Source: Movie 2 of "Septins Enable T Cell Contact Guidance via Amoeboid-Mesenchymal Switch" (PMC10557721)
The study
The authors place activated primary human CD4+ T cells on flat elastic gels printed with adhesive ICAM1 patterns, film them live, and test how septin GTPase activity affects their shape and movement, using the septin inhibitor UR214-9 with DMSO as control.

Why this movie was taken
It is a close-up of cells on parallel ICAM1 lanes, 1 µm wide and spaced 15 µm apart. The image is greyscale transmitted light in a single panel; no fluorescent marker is shown, and no label marks the lanes. The paper refers to this movie for cells before and after UR214-9, but the frames seen carry no treatment label, so if and when the drug is added is unsure. The movie number is also unsure: the file order suggests Movie 1, but that is a wide-field view. The printed clock runs from 00:00:00 to 00:29:55 (h:min:s). Scale bar 10 µm.

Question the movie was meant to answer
What shape do the T cells take on the ICAM1 lanes, and how and in which directions do they move over time?

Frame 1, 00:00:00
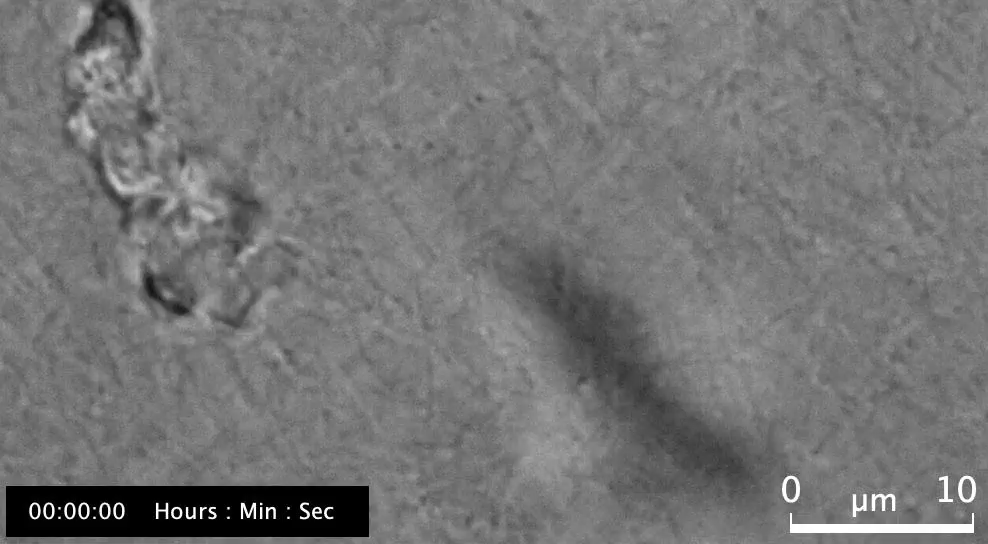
An activated human CD4+ T cell is crawling, or poised to crawl, through what looks like a fibrous matrix. Fine criss-crossing fibres fill the focused background and no printed lane is visible, so although the study describes flat ICAM1 lanes, this cell is probably embedded in a gel such as collagen I, as in the paper's companion movies. Inside such a gel adhesion is not essential: dendritic cells lacking talin, which integrins need to grip, migrate through collagen about as well as normal ones (PMC12307229). Actin polymerisation pushes out the front, while myosin II contracts the cortex and pulls in the rear. Septins are GTP-binding proteins that assemble into filaments under the membrane, where in other work they stiffen and organise the actomyosin cortex. Nothing here shows whether the septin inhibitor UR214-9 is present.

The one sharply focused cell is already polarised and elongated, with at least 19 µm of its body in view and the rest outside the field. Its body is lobed, with shallow narrowings between segments, which suggests uneven cortical contraction or passage between fibres. One end broadens into thin, ruffled extensions, probably the leading edge, but a single frame cannot give direction. The blurred dark streak nearby lies at another depth and cannot yet be identified as a cell.

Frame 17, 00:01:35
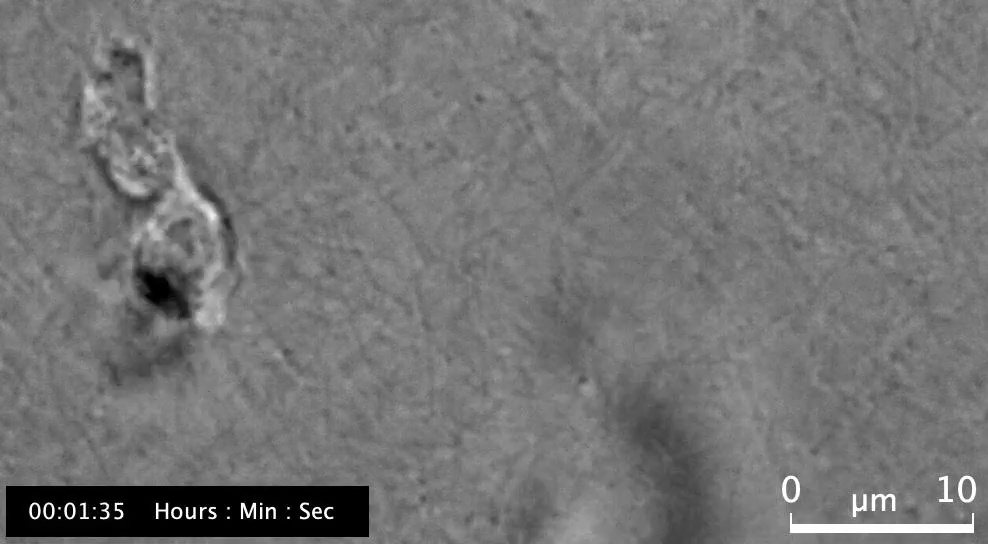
The T cell is now showing its direction: the ruffled end is the front, as guessed earlier, because the opposite end is being pulled in toward it. That rear enters view by about 01:05 and advances roughly 1.5 µm in the next 30 s, probably through myosin II contraction as the rear loses its hold on the matrix. The focused front barely advances, so the body is shortening as well as moving. The waist between segments stays nearly fixed relative to the surrounding fibres, as if the cell were drawing its rear up to a held site or through a narrow gap.

At the front, a thin side lobe retracts by 00:25, regrows by 01:15 and withdraws again, suggesting actin protrusions that probe the matrix without gaining a lasting hold. A second, blurred protrusion appears within about 20 s and persists, so part of the front probably reaches to another depth.

The dark streak bends and shifts several micrometres while the fibres stay still, so it is more likely an out-of-focus motile cell than a fixed feature.

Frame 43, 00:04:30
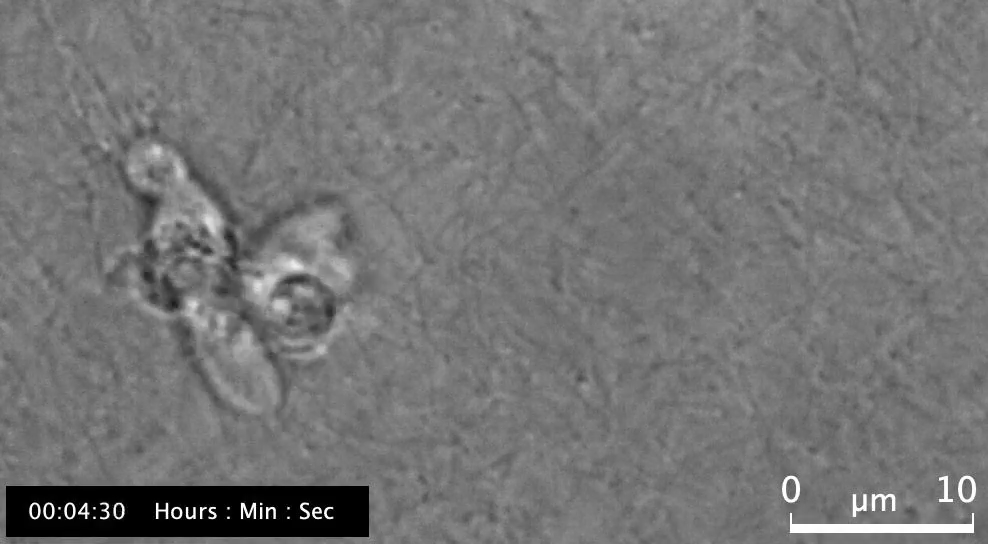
The T cell is emptying its rear while its front branches and competes for direction. The rear tip moves forward about 6 µm in under 3 min and shrinks to a small knob. The waist hardly moves, which strengthens the idea of a held site or a narrow gap between fibres, with contraction probably squeezing cytoplasm forward through it. Several thin, nearly parallel strands are left behind the knob, probably retraction fibres still attached to the matrix, although matrix fibres drawn into line could look similar.

At the front, a sideways lobe grows within about 30 s (by 02:35), extends a thin flap by 03:05, then rounds up as that flap withdraws. On the other flank, blurred lobes appear around 03:00–03:25 and are lost. A smooth, flat lobe then advances nearly along the cell's axis, while a fan spreads beside the rounded lobe by 04:30. The side branch appears to join the body by a narrow neck, so it is probably the same cell. It lies several micrometres off-axis, so it may be poorly anchored.

The main body moves only about 1 µm: the cell is rearranging more than travelling. The blurred streak leaves view by 02:35, again consistent with a motile cell.

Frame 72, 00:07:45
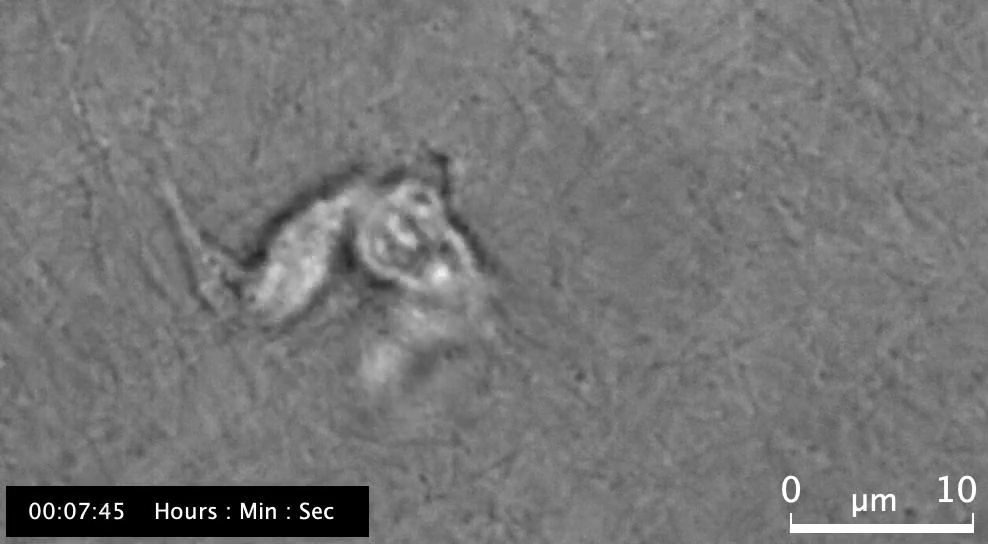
The T cell settles its competition between fronts by turning: the sideways branch becomes the new front, and the cell drains into it. This corrects my guess that the branch was poorly anchored. The axial lobe collapses within about 35 s, while the fan lengthens into a blunt finger. A thin flap spreads on the other side by 05:35, but it and the rounded lobe shrink back and are gone by 07:10.

The branch then fills, bends, and pushes a rounded lobe onward, carrying the leading edge about 7 µm. The narrow neck and, from about 06:05, the new bend hold their positions while cell contents pass through. That is what a cell threading gaps between fibres would do, though adhesions or self-made contractile rings could also fix these sites. Contraction behind them probably drives the flow, with actin growth extending the front.

The rear barely advances but thins to a strand, suggesting persistent attachment along the old path. A turn this sharp suggests a choice among openings around the cell rather than guidance by one straight track. Blurred extensions at the front probably reach to another depth.

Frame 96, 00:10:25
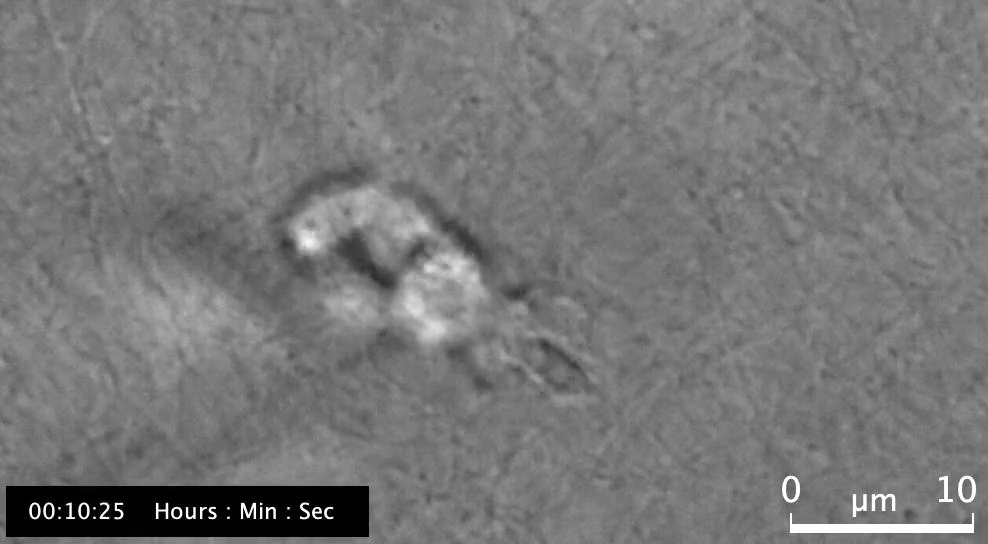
The T cell lets go of its old track and commits to the new direction. By 08:35 most of the thin rear strand has withdrawn into the body, yet a fine thread still trails from the rear end and that end barely advances until 09:05. It then rounds up and moves about 4 µm in 80 s. This release followed by shortening fits the earlier idea of a persistent rear attachment, with myosin II contraction probably driving the retraction. The outer bend stays nearly fixed while contents move around it into the front lobe, now set off by a narrowing.

Blurred lobes appear beside the front, fade and reappear on other sides within about 25 s. These are probably blebs or actin protrusions entering the matrix at other depths. Ruffled folds come into focus ahead of the lobe from about 08:50. A smooth finger shoots out from them by 09:45 and is largely lost by 10:05, then a ruffled extension reaches 6–7 µm beyond the rounded lobe by 10:25. It is probably an actin-rich lamella in the focal plane that has found an opening or a hold.

A broad blur behind the cell, lighter than the background where the early streak was darker, is probably another cell, perhaps on the opposite side of the focal plane.

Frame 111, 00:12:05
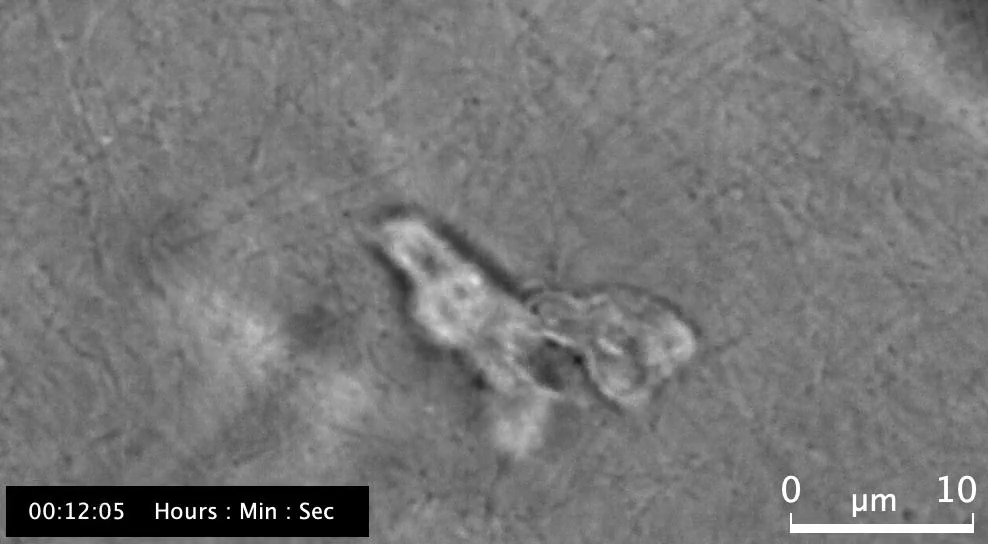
The T cell straightens its body and splits its front again before one branch takes over. The hooked rear uncurls by about 11:10, then tapers, and the rear end moves about 4.5 µm over the interval. The wide segment ahead of it stays almost in place, so the rear is again drawn up to a held or confined region, probably by myosin II contraction.

At the front, a rounded lobe swells to one side by 10:45 and lengthens until about 11:30, then blurs and shortens, suggesting that it has moved to another depth. A thin, rimmed flap emerges from the earlier lamella by 11:10, advances about 3 µm in the next 20 s, then slows. By 12:05 it has thickened into a lobed front. This looks like actin-driven spreading followed by cytoplasmic filling. The lamella's base stays put throughout, consistent with attachment to fibres there or with a gap that the cell is threading. The new front veers from the straightened axis, so this is another change of course.

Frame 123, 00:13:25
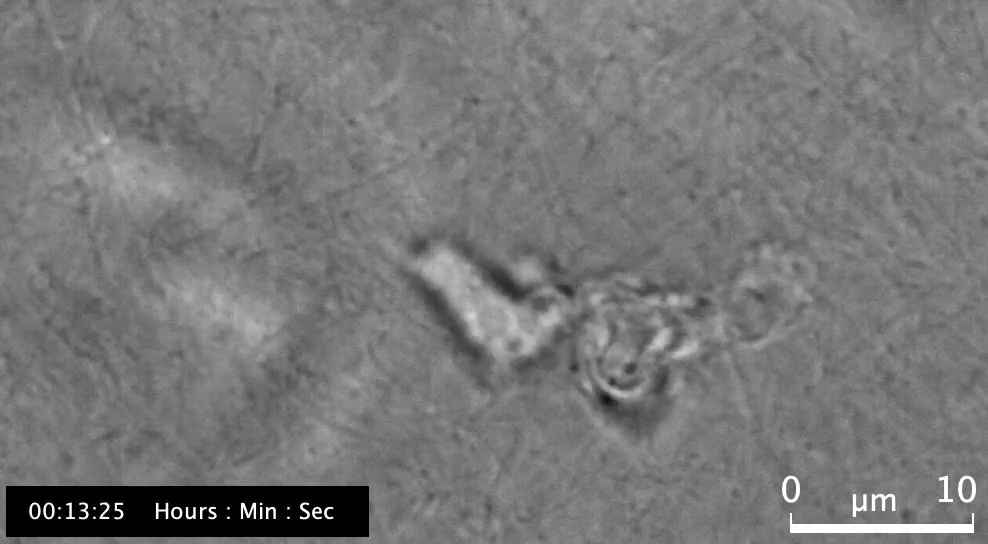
The T cell gathers its front into a ball, then sends a new leading process out from it. By 12:45 the lobed front that had won the last competition has rounded into a compact lobe about 5 µm across, joined to the rear body by a narrow neck. This suggests that cortical contraction outpaced spreading. The lobe then hardly travels, though its texture keeps rearranging, so it may be receiving cytoplasm through the neck, or possibly the nucleus.

The old side lobe thins to a taper by 12:45 and is gone by 13:25, supporting the idea that it had little hold. A blurred flap opens on the opposite side by 12:55 and also fades, while a dark, blurred protrusion appears below the ball from about 13:05, probably at another depth. The extension that lasts starts as a short lobe at 12:55, becomes a finger by 13:10, and ends in a ruffled pad on a thin stalk, gaining roughly 6.5 µm in 30 s. At about 13 µm per minute this is fast, so actin growth drives it, perhaps helped by pressure from the contracting body, and the pad may be testing the matrix ahead. The rear tip follows by only about 2 µm, so the cell lengthens before its body catches up.

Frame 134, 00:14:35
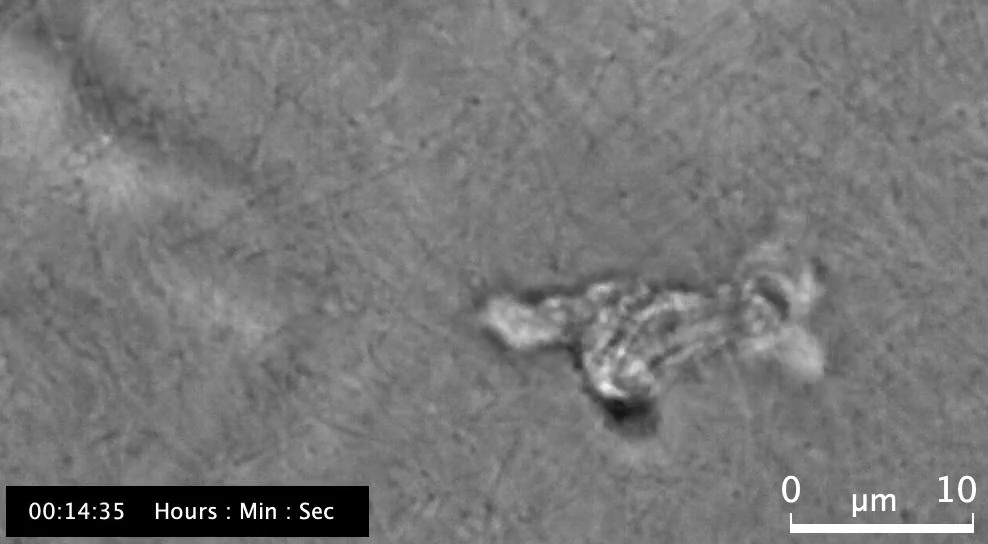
The T cell is now paying back its earlier lengthening: the rear catches up while the front stops advancing. The rear tip moves about 5.5 µm in 70 s and swings into line with the body, and its segment shortens to roughly half its length. The central lobe's outer tip stays almost fixed and the neck behind it widens, so rear contents are probably being squeezed through by myosin II contraction toward a site still held in the matrix. A dark, blurred protrusion swells from that outer tip by 14:35, so part of the cell there probably reaches to another depth, which could help to hold it.

The ruffled front pad rounds into a smooth lobe on its thin stalk by 13:50, showing no net advance. From about 14:25 the stalk fills out, and streaks run from the central lobe toward it by 14:35, consistent with cytoplasm moving forward. The pad meanwhile breaks into blurred lobes splaying to both sides, probably blebs or protrusions entering the matrix at other depths. The pad's position holds, so it may have found a grip or be wedged between fibres, but the next direction is undecided.

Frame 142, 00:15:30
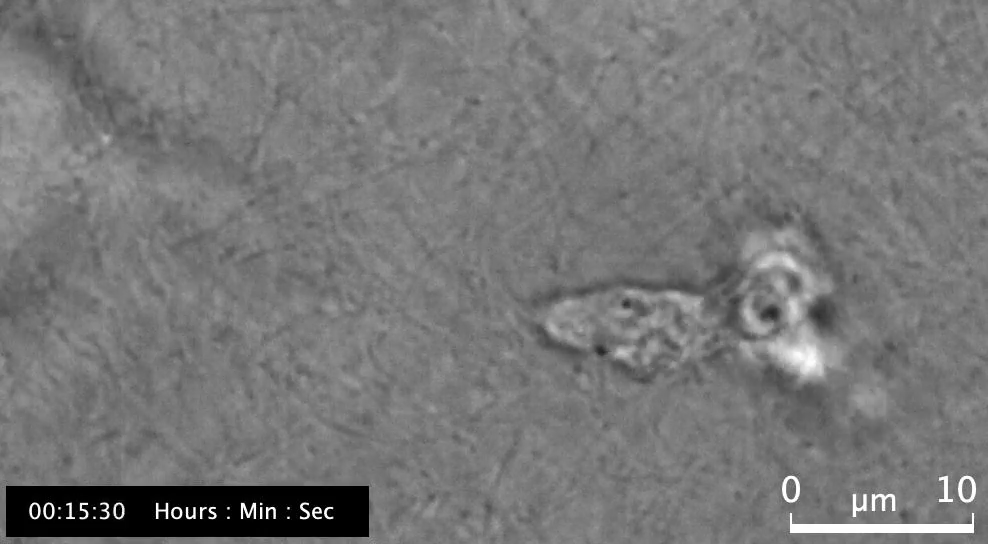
The T cell lets go of its side anchor and streamlines its trailing body while loading its front. The dark protrusion on the central lobe's outer tip, the place I took for a held site, pulls in to a small point by about 15:05; the point stays put until 15:15, then is absorbed into the body by 15:25. The rear tip stands nearly still until about 14:55, creeps forward, and gains its fastest 1.5 µm or so between 15:10 and 15:25. This coincidence suggests that the side protrusion was helping to hold back the rear, and that myosin II tension shortened the cell once it released. The streaks I read as forward flow give way to small granules by 15:05, so they may have been membrane folds instead.

The front swells from about 15:05 into a rounded, ringed compartment roughly 4 µm across, joined to the body by a narrow neck. It probably holds cytoplasm pushed from behind, bulging into an opening beyond the neck. Blurred lobes still extend to both sides, but the compartment itself hardly advances, so the next direction remains open.

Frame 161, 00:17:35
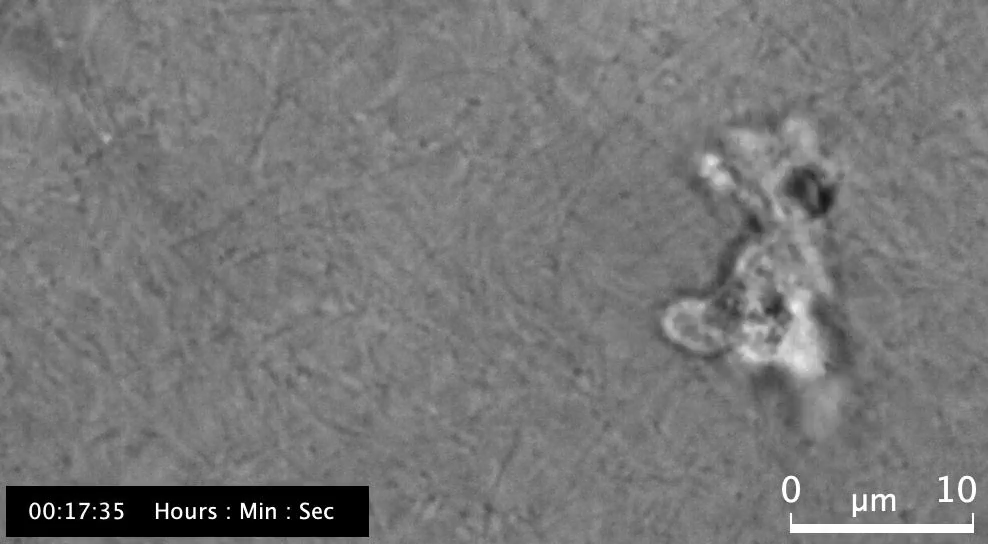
The T cell turns again by about 90° and drains its old rear into a new axis. A thin, folded flap shoots about 4 µm sideways from the front compartment by 15:50, fast enough for actin-driven spreading or a bleb. It broadens into a lobe by 16:10 and peaks near 16:30, then makes no net advance. By 17:35 its end has split into a finger and blurred lobes, so it probably lacks firm hold.

The trailing body shortens steadily from about 9 µm to a 3 µm bud, its tip moving in at roughly 3 µm per minute. Dark granules gather at the neck by 15:50 and lie inside the compartment by 16:30, so contents are being carried through while the neck itself hardly moves and the compartment enlarges. Myosin II contraction is probably pushing them. This pace lacks the earlier stick-and-release, suggesting weaker rear attachment.

A blurred lobe on the opposite side lengthens, shortens and regrows, leaving two opposed fronts competing. Repeated turning of this kind fits a cell sampling openings in a matrix better than one following a single track.

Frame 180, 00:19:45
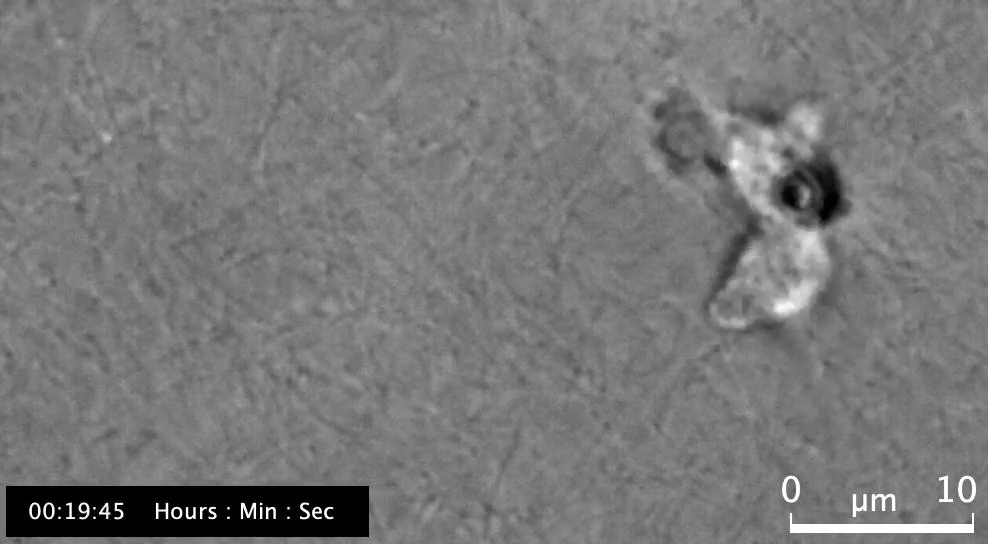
The T cell resolves the contest between its opposed fronts: the flap side wins and the other side becomes the rear. The losing lobe's blurred tip withdraws by 18:15, leaving a wedge that lingers until 19:25, then retracts about 2.5 µm in 20 s. That abrupt end suggests release of a lingering attachment. The old rear bud is also largely absorbed, and the granular compartment shrinks while the segment beyond the neck broadens. Myosin II contraction is probably driving contents through this still-stationary neck.

A lobe beside the neck appears at 17:55, comes into focus by 18:15 and is gone by 18:45. On the winning side, the finger collapses before a thin flap reaches out about 4 µm by 19:05, fills by 19:25 and rounds up by 19:45, as a neighbouring blurred lobe withdraws. I judged this front poorly held, but its base evidently persists. The dark ringed lobe beside it stays in place and may be a bulge out of focus rather than an anchor.

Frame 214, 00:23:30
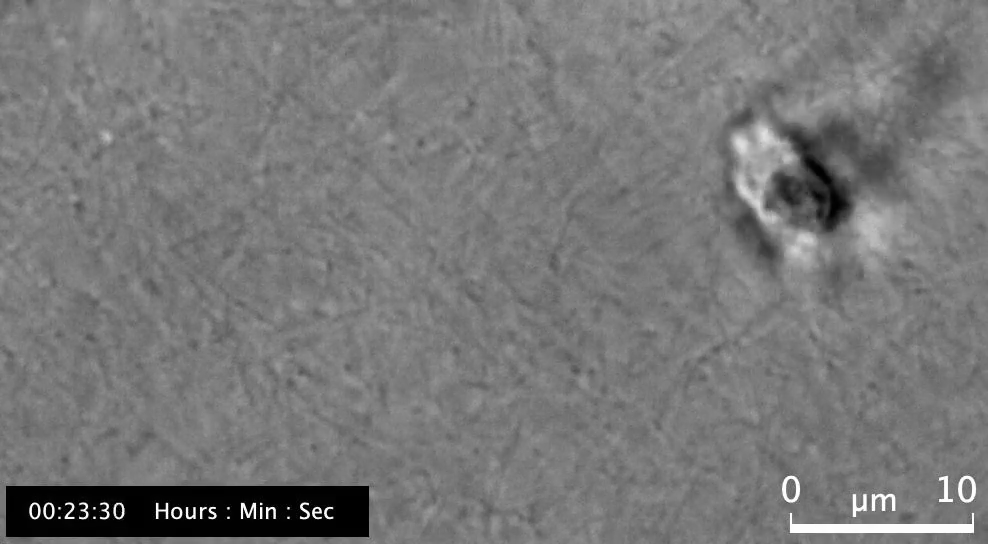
The T cell gives up its two-segment shape and gathers into one compact body while sending protrusions out of the focal plane. No front present at 19:45 lasts: the flap and its neighbouring lobe thin out and are gone or reduced to traces by about 21:00, so my call that one side had won was premature.

The broad, sharply focused segment beyond the neck becomes the rear. Its tip moves in by about 3.5 µm, roughly 1 µm per minute, and it shrinks to a small remnant by 23:30. The smooth pace suggests myosin II contraction pulling against weak attachment. The dark ringed region hardly moves and enlarges into a thick, layered mass by 21:35, probably receiving those contents, so it may be anchored or lodged in the matrix.

Opposite the shrinking rear, a blurred extension appears at about 20:50, reaches about 5 µm by 22:15, then splays and shifts. It is probably a protrusion reaching to another depth, although another out-of-focus cell could contribute. The body slows sharply, moving only about 2.5 µm in nearly 4 min.

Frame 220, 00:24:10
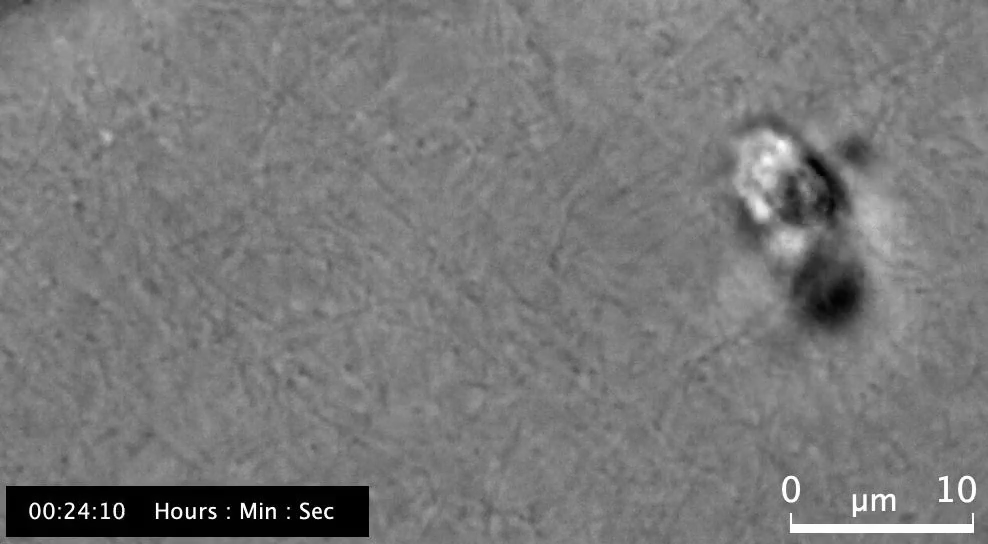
The T cell reverses itself: the end it has just been pulling in as a rear becomes the site of a new protrusion, while the body stays put. The long blurred extension on the other side swings and shortens by 23:45, fades through 23:55, and is only a small rounded knob by 24:05. This quick withdrawal suggests that it had no firm hold.

As it declines, a faint ragged process spreads from 23:35 beside the small bright remnant of the old rear. Between 23:55 and 24:05 it becomes a compact, dark lobe about 4 µm across, which persists at 24:10, with the remnant forming the bridge between it and the body. The lobe is blurred, so it has probably pushed into the matrix at another depth, beside the space the rear had vacated. Cytoplasm has probably been pressed into it by cortical contraction, as in a large bleb, although an actin-driven protrusion gathering into a ball could look similar.

The granular mass moves little as it begins to shrink, so it probably remains anchored or lodged while the cell tests this direction.

